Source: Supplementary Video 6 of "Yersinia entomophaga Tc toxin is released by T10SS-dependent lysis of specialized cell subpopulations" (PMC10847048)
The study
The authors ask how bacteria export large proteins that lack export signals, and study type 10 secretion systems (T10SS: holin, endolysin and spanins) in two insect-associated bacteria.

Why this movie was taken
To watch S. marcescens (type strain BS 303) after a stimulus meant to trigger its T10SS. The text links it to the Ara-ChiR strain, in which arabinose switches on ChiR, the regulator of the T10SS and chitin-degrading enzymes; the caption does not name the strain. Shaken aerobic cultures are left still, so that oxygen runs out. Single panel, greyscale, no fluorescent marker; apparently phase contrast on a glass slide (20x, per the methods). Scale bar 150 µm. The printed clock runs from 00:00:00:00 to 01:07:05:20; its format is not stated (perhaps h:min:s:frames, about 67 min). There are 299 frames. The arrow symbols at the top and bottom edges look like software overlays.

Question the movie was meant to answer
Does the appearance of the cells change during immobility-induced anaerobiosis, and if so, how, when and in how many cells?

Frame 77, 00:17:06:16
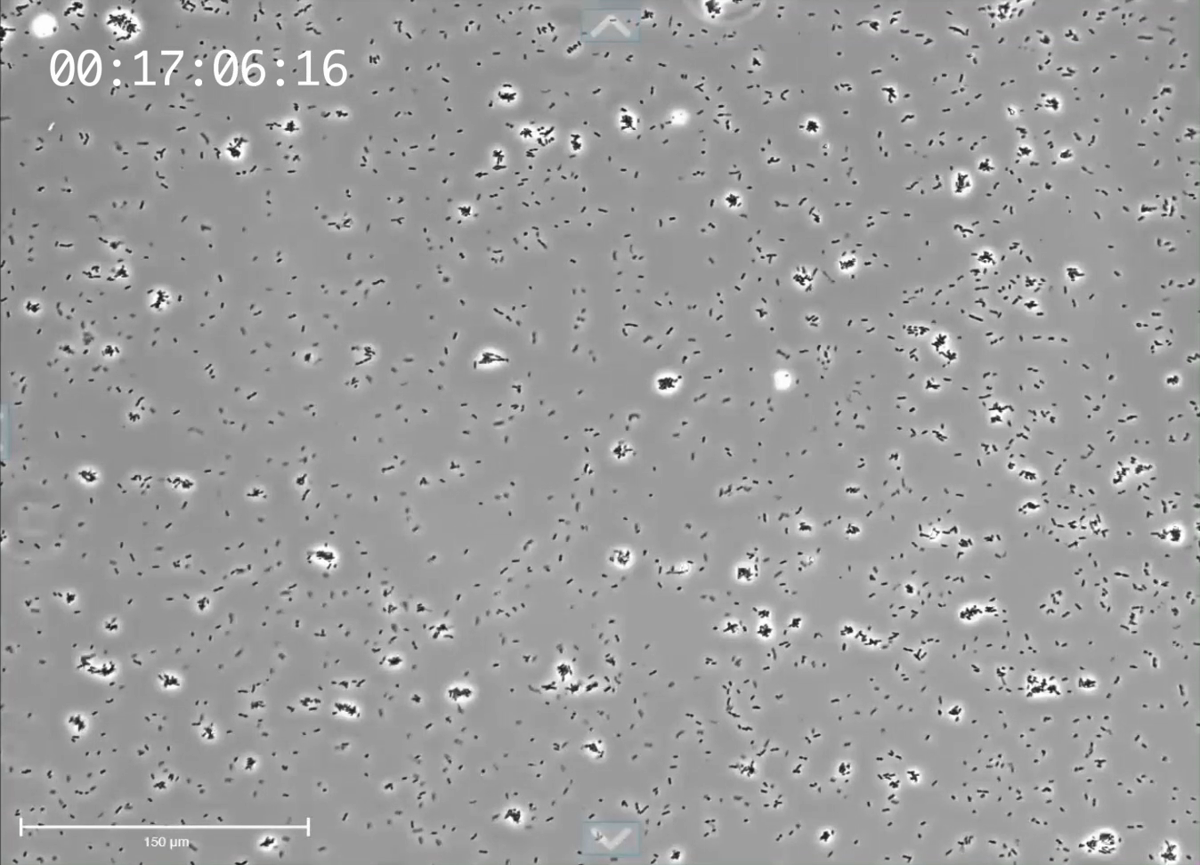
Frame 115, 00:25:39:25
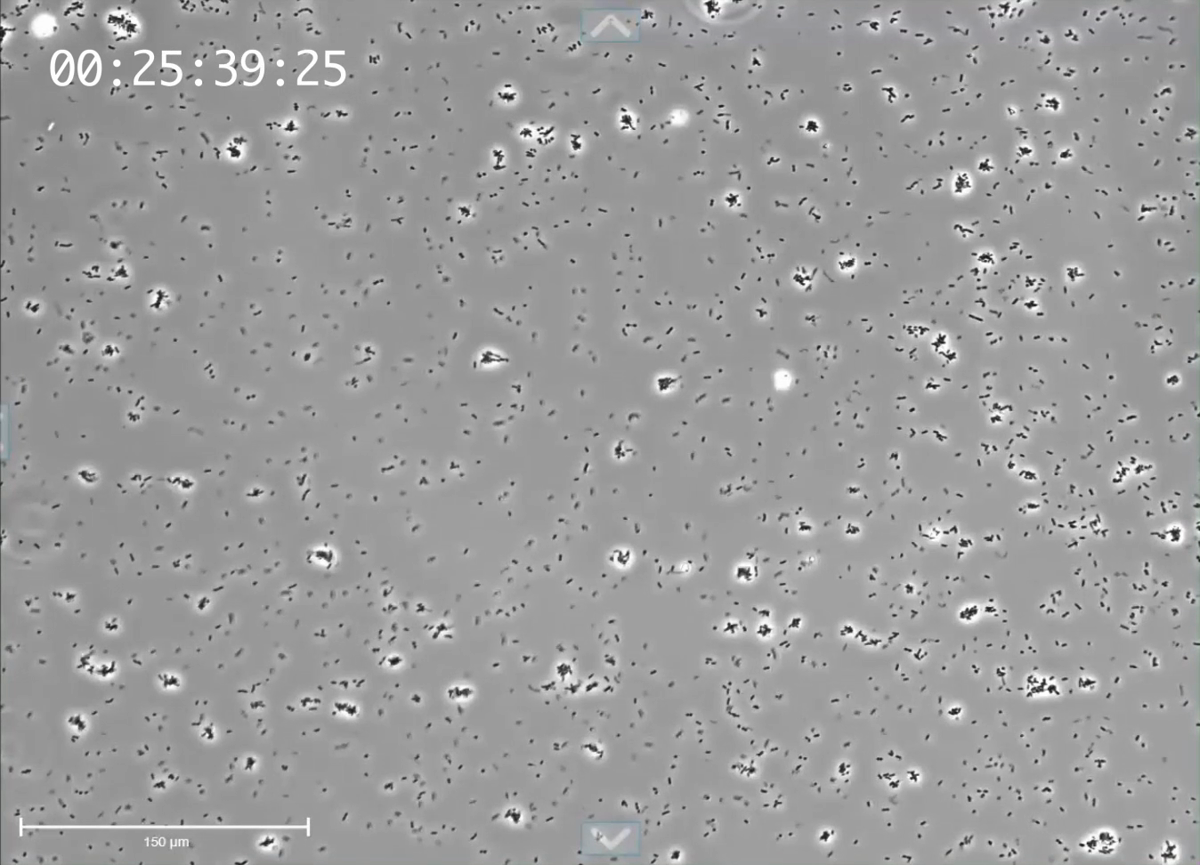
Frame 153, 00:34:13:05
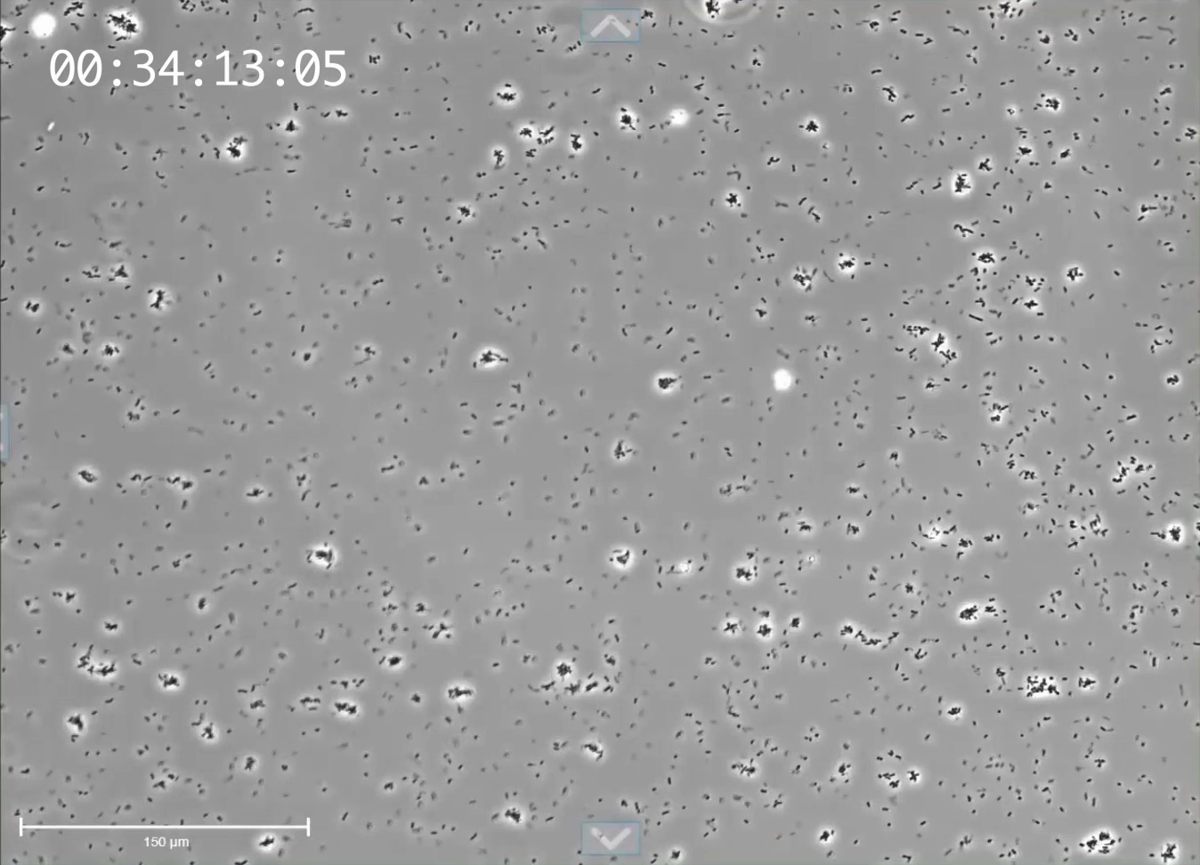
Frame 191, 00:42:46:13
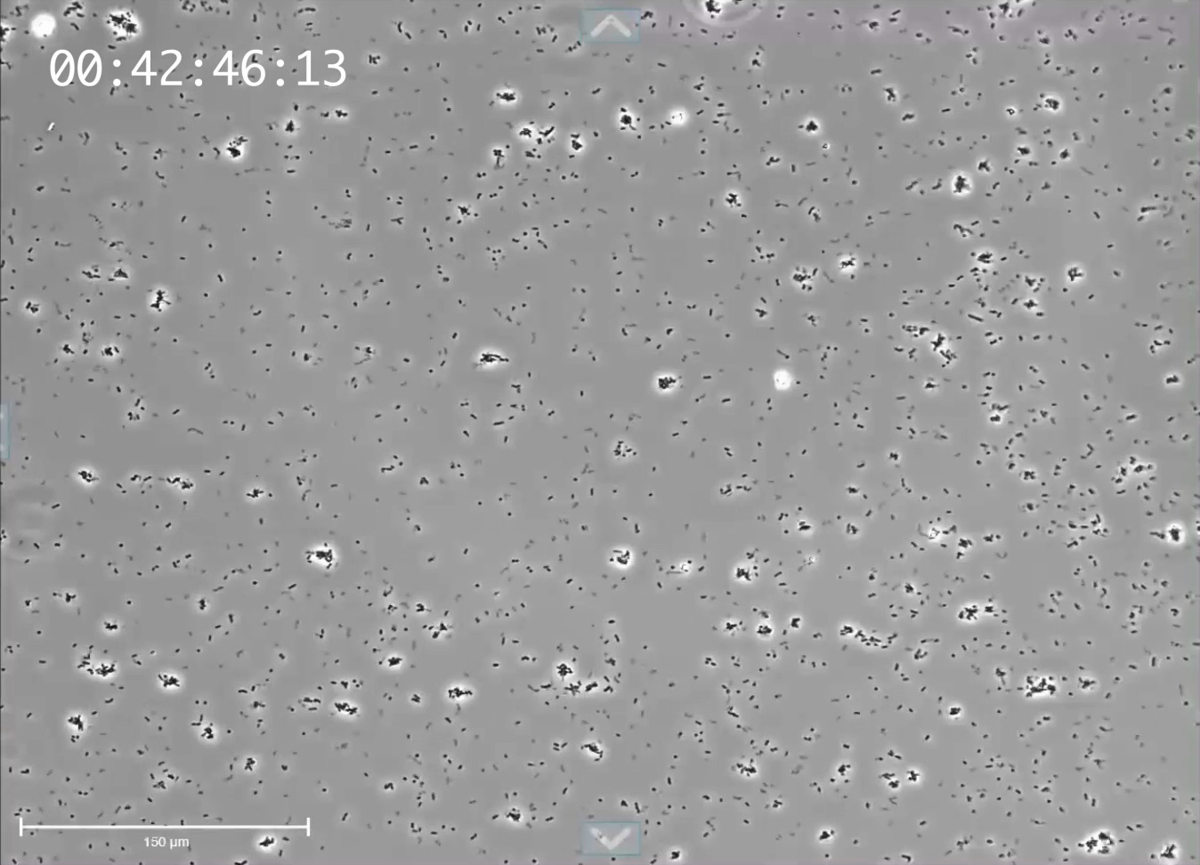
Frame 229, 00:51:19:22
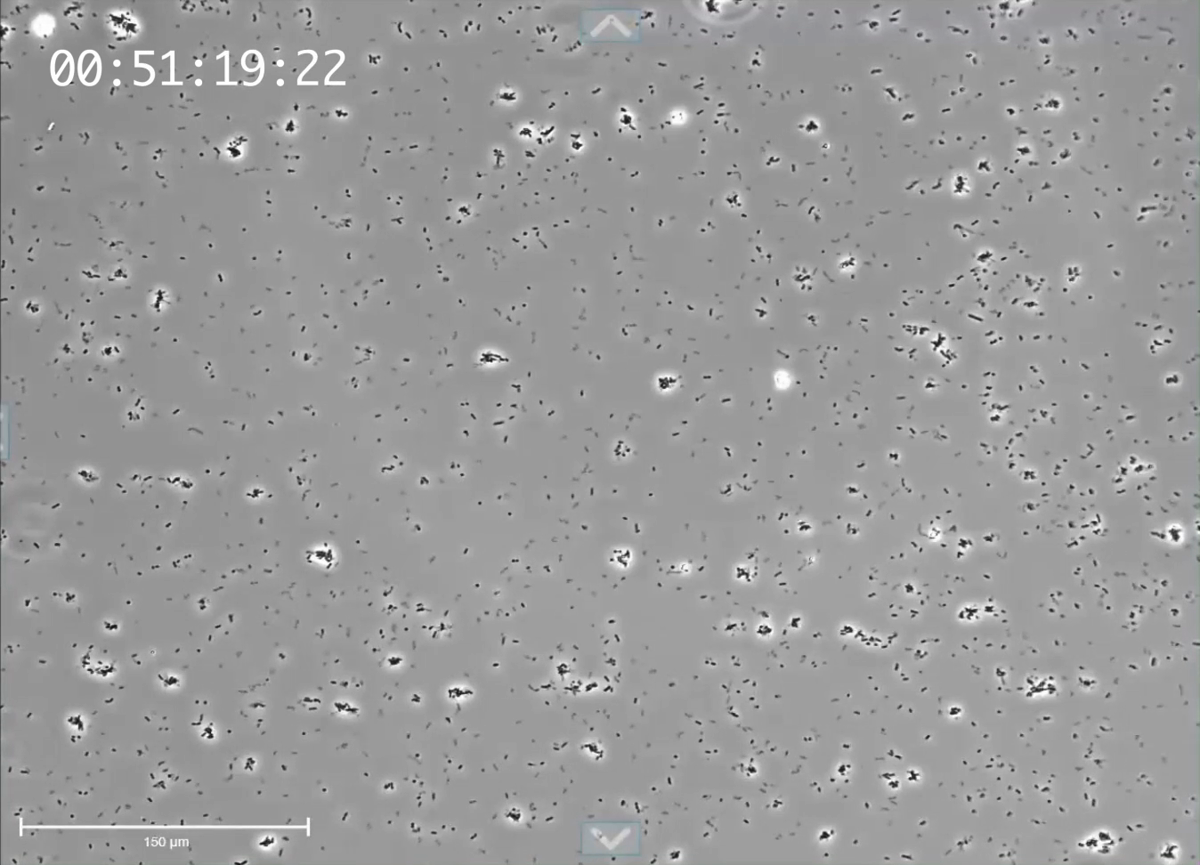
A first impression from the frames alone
A dense, rounded stage precedes many collapses and predicts them. Frames, as counted in the notes: about half of later collapses start from nearly round dense cells, and of cells dense near 43 min about 55% of round ones but 24% of rods lysed by the end. Survivors mostly stay rods. Established: lambda-infected cells without spanins become spheres after the wall is cut. Inference: the round stage may be a committed cell waiting for its last barrier to fail. Since some round cells stay dense to the end, the wait may be long or the final step may sometimes fail.

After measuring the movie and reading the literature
Serratia rods that round up often burst
In this one movie, 79 of 101 Serratia cells that changed from rod to dense round body later burst, against 45 of 221 that stayed rods; what causes the rounding was not tested.

What cannot be tested comes first. No movie shows a T10SS knockout, uninduced cells or aerobic cells, and there is no second live S. marcescens movie. Whether the secretion system causes the rounding, and whether rounding commits a cell to die, are therefore open. The source figure of this experiment could not be viewed.

What is seen: left without oxygen, many isolated cells shorten into dense, nearly round bodies and later collapse. Focus blurs to frame 189 and is reset at 190, so I compared the sharp start with frames 191-299. Of 101 cells that changed from rod to round, 79 lysed; of 221 that stayed rods, 45 did; the result is the same in all four quadrants. With shape read several frames earlier, round cells collapsed about nine times faster than rods. The reader's 55% and 24% agree in direction and roughly in size with mine.

Roundness alone is a poorer sign. Among 42 cells round at frame 1, 14% had lysed by frame 191 and 26% by the end, less than rods. Of cells round at both times 2 of 19 lysed, or 16 of 49 with looser limits. Some of these may be inert or debris. Nor is rounding required: 15% of 163 collapses began from clear rods. Lysis does not rise smoothly with shortening, and darker round cells lyse more, though shape still predicts after adjustment for darkness.

The wait is long and variable. Half of the 101 had collapsed 36-54 frames after frame 191, about 8-12 minutes if the clock is in hours, minutes and seconds; 22 never did. Of 30 cells seen rounding later, 16 collapsed and 14 did not.

A cut wall awaiting a last membrane step is the likeliest meaning, by analogy with spherical spanin mutants of lambda and Mu, spanin-less Yersinia and Pseudomonas. Against it, the bodies stay dark and do not swell, and ghosts of 73 round cells returned to about the original length, which would also fit contents shrinking inside a surviving rod-shaped wall. That sign is not specific: ghosts of rods lengthened too (85% of 39), no envelope appeared in averages, and ghost axes keep little memory of the rod. General anaerobic stress remains possible.

The Yersinia live movie lacks an obvious round stage, apart from a late rise in small round objects. The passages I read in the source paper do not mention rounding in Serratia. Rod, round, burst is published for Pseudomonas; what remains is a new species and setting, and a longer wait.

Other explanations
(1) Contents shrink inside a surviving rod-shaped wall (about 25%). For: ghost length; dot-plus-faint-tail examples. Against: ghost axis barely follows the rod axis (35 deg, chance 45, p=0.024, n=72); averages show no envelope beside the dense body, though 20x might not resolve it. (2) Anaerobic or slide stress rounds cells independently of the T10SS (about 20%). Nothing here excludes it; the shape-lysis link alone cannot tell them apart. (3) Rods tipping on end (under 5%): some long cells become two adjacent dots in place; a few tipped cells are possible. (4) Defocus or compression (under 3%): effect is measured after refocus, and stayed-rod cells keep width ratio 1.01. (5) Round cells are merely short cells: against it, initially round cells lysed least.

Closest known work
Nearest: PMC4834629 (passages read). Pseudomonas rods turn round in 5-10 s and explode, dependent on endolysin Lys; 86% of 150 round cells last <60 s, some far longer; future round cells are longer and often dividing. Same: round before burst, variable wait, long cells prone. Left as new: S. marcescens under T10SS-triggering conditions, waits of minutes, and the contrast between becoming round and being round from the start. PMC10865782 (passages read): lambda with spanins leaves rod-shaped ghosts; spanin mutants end as spheres. PMC9239132 (passages read): Mu lysogens round slightly before bursting; spanin mutants spherical. PMC10847048 (source, passages read): spanin-less Yersinia spheroplasts. PMC10847046 (passages read): Yersinia ghosts, spanin step suggested as a checkpoint. PMC13284979 (passages read): argues T10SSs are non-lytic in Salmonella and that BS303 lysis reflects overexpression. PMC5778951, PMC10101115: search hits, not opened.

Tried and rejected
Rejected by measurement: defocus, short-cell and field-position explanations. Tested without support: an envelope beside the round body in aligned averages (not seen); ghost-axis memory (weak). Abandoned: timing rounding onset before frame 190, because of defocus. Not possible here: knockout, uninduced or aerobic controls; a replicate movie; blinded manual tracking. Not opened: source figures and Reporting Summary.

